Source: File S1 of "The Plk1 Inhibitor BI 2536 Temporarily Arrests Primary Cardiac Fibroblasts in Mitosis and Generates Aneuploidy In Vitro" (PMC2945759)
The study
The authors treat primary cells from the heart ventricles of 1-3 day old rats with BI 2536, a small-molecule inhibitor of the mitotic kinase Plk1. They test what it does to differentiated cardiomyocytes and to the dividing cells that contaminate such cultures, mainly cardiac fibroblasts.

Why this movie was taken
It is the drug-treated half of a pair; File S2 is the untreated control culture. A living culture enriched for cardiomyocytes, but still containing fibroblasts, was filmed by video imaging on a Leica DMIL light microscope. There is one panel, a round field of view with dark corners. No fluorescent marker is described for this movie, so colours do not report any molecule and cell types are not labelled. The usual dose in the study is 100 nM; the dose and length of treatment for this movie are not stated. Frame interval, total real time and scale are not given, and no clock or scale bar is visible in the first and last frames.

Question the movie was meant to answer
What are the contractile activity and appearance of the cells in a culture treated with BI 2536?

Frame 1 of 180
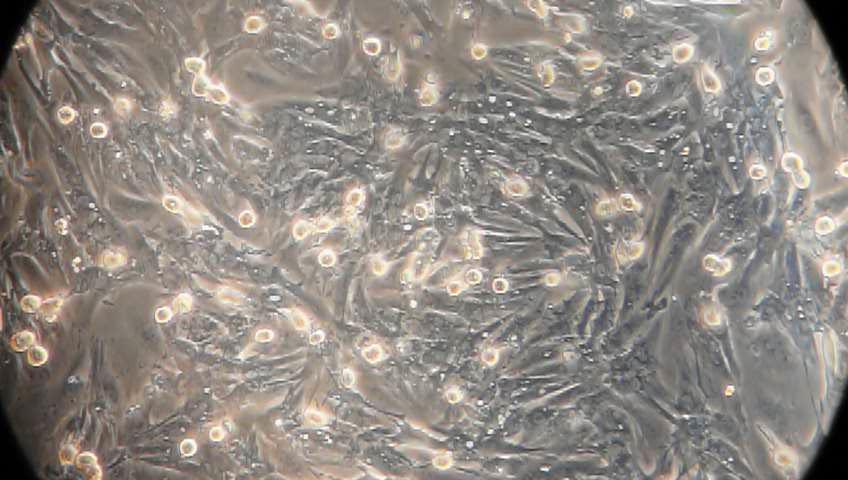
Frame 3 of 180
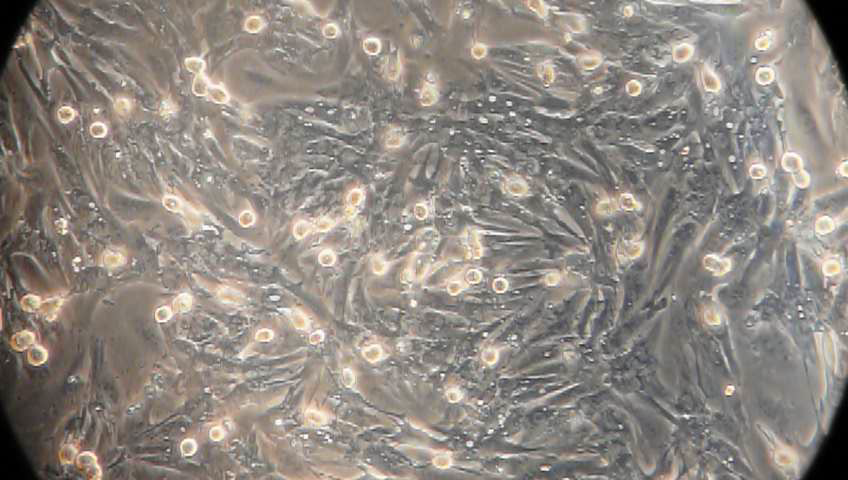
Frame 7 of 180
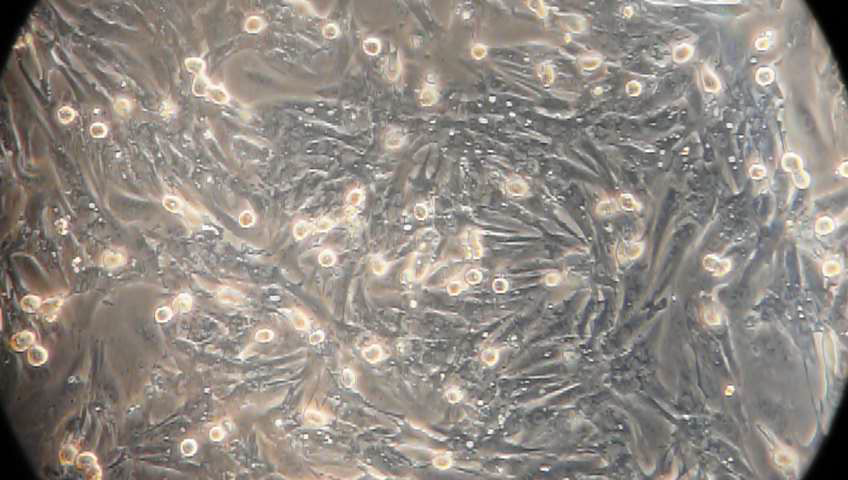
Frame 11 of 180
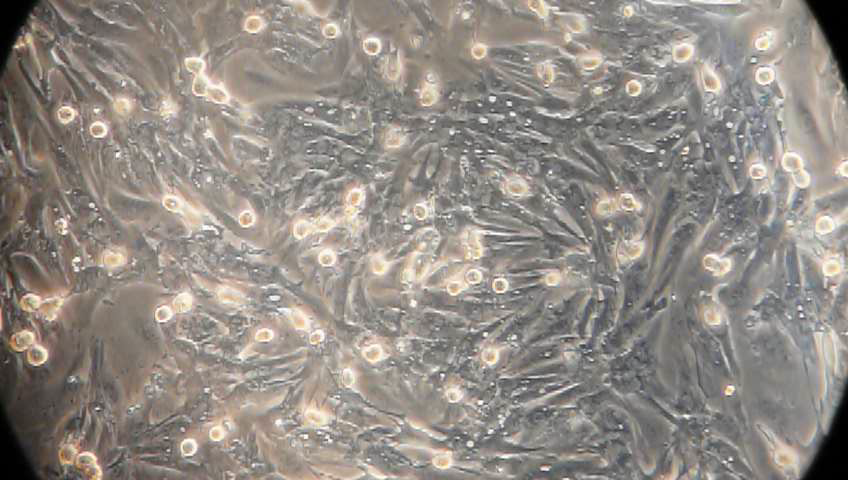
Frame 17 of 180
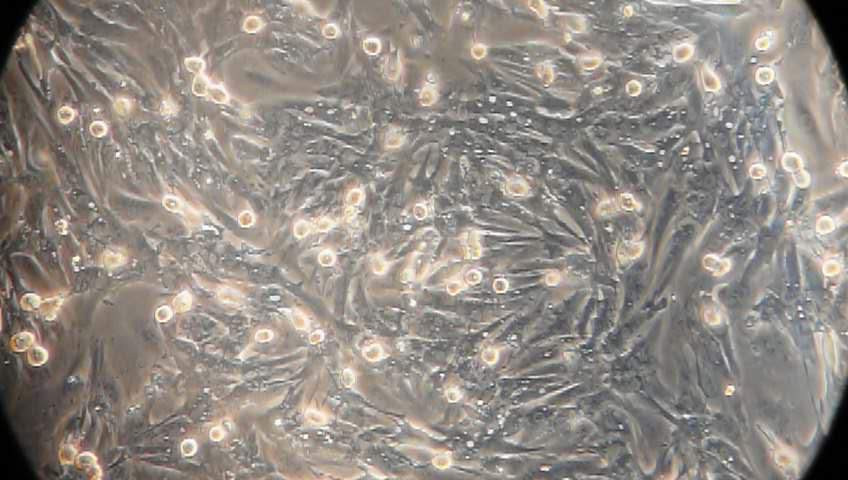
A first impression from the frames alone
The beat interval lengthens at every step while beat duration stays nearly constant. The notes place half-relaxation of the three complete beats near frames 50-51, 95 and 154. The beat already under way at the start is in its main relaxation at about frames 11-17. Successive half-relaxations are therefore about 35, 45 and 59 frames apart, so the rhythm may be slowing steadily and not just varying. The first interval is an inference, because that beat's onset was not filmed. Each complete contraction stays above half its peak for about 21-23 frames, so the rest phase accounts for most of the lengthening. Pacemaker cells might be approaching threshold more slowly as the dish cools, under illumination, or at the end of a burst of beats. The control also has a longer second interval (about 50, then 69), which argues for a filming condition more than a drug effect.

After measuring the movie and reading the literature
Heart-cell beats space out; contractions barely change
In both short clips of rat heart cells, one drug-treated and one untreated, each of three beat-to-beat intervals is longer than the one before while each contraction lasts nearly the same time, but so few intervals cannot tell real slowing from ordinary irregular beating.

The test that would decide the meaning of this observation, a recording of minutes with logged time, temperature and light, cannot be run on these files. What follows rests on three intervals in each of two dishes.

The sheet of heart cells in the treated dish contracts as one. The clip catches the end of one beat, three whole beats and the rest after the last. I aligned the frames, extracted the dominant motion and timed each beat. The reader's numbers hold: half-relaxations fall at frames 15.5, 51.2, 95.6 and 153.8, giving intervals of 35.7, 44.4 and 58.2 frames. The first interval does not need the unfilmed onset. The trend holds at three thresholds, in 77 of 77 usable tiles (repeat readings of the same beats) and in unregistered frames. It is not noise.

Contraction in this dish stays fixed: three widths of 21.5, 21.3 and 21.4 frames, with relaxation if anything slightly faster. The rest grows from 14 to 37 frames and accounts for the lengthening. The first rest is so short that about 10% shortening remains three frames before the next beat.

The untreated control also rises at both steps: 44.7, 49.9 and 69.1 frames. The drug is therefore not needed. But contraction there is not quite constant: the last beat is wider than the first in 69 of 72 tiles, by a median 6%. The rest still takes nearly all the change.

A changed camera rate would rescale beat width, and no frames repeat. Marked cooling should slow relaxation (inference), yet treated width changes under 1% when 5% would be detected. The control's widening leaves slight cooling possible there. Light cannot be tested.

What remains is the timing of the next trigger. Published cultures show wide, correlated interval swings and pauses between bursts. I first thought correlation would make two rising runs common. Simulation says otherwise: 2.8% for independent intervals, 3.5-4.2% with published correlations. This went against me, though the pattern was chosen after it was seen. I still favour ordinary variability (52%) over a real deceleration after a burst or handling (35%), but not strongly. Both causes are inferred.

The paper says only that beating frequency was similar; none of Figures 1-5 plots beating. The nearest paper, PMC4452796, already reports irregular intervals and pauses in the same cells by the same method. What is left is an accurate measurement in 2 of 2 short clips, with no new mechanism.

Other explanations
1. Real deceleration (end of a burst, or recovery from handling or stage movement before filming); about 35%. For: 2 of 2 movies rise, chance 3-4%; pauses between bursts of faster beats are known. Against: 3 intervals each, no longer record, handling not described. 2. Cooling on an unheated stage; about 8%. For: cooling slows hiPSC-cardiomyocyte beating, and the time-normalised beat changes little; no heated stage in the passages read; control beats widen 6-7.5%. Against: in the treated dish the interval rises 63% while width changes under 1% and relaxation does not slow, where 5% would be seen; enough cooling within a few beats is implausible (inference; real time unknown). 3. Illumination; about 2%: not testable, no dark period; the one light-effects search returned only engineered light sensitivity or imaging methods. 4. Capture-rate change or lost frames; about 2%: a rate change would rescale beat width, and there are no duplicates; frames lost only during rests cannot be excluded without timestamps. 5. BI 2536 causing the trend; about 1%: the control shows it too.

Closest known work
Nearest: PMC4452796 (opened): neonatal rat monolayers, 30-s videomicroscopy at 37 C; reports beat-interval SD, pauses over 3 s, and pauses between bursts of faster beats. Same: cell type, method, irregular intervals. Differs: tests substrate; no steady lengthening or contraction width in passages read. PMC9541716 (opened): murine monolayers, 15-min electrical records with wide interval swings, short runs, pauses, self-similar correlation. Same: spontaneous undrugged interval change. Differs: hundreds of beats, shifting origin; contraction width not in parts read. PMC10098744 (opened): hiPSC-cardiomyocyte rate falls with temperature; bears on cooling only. PMC8178324 (not opened, abstract opening only): interval synchronisation in clusters. Left as new: only that 2 of 2 clips of 3 intervals rise in order, with the rest taking nearly all the change; no new mechanism.

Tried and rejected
Plain frame difference was swamped by shake and noise, so I registered frames and used PCA. Capture-rate change, duplicate frames and brightness drift: not supported. New trigger site: none seen, low power. Cooling: tested by width and relaxation with injected stretch; against it in the treated dish, but control widening leaves slight cooling open there. Idea that correlated noise makes two rising runs common: rejected by simulation, 3.5-4.2%. Constant contraction in the control: rejected, 69 of 72 tiles widen. Amplitude decline: flat in PC1; the raw template gives 0.88-1.01 treated and 0.69-1.01 control, the 0.69 being a beat filmed only in relaxation; not resolved further. Treated beats are wider than control beats (21 vs 12 frames): one dish each, frame rates unknown, not pursued.

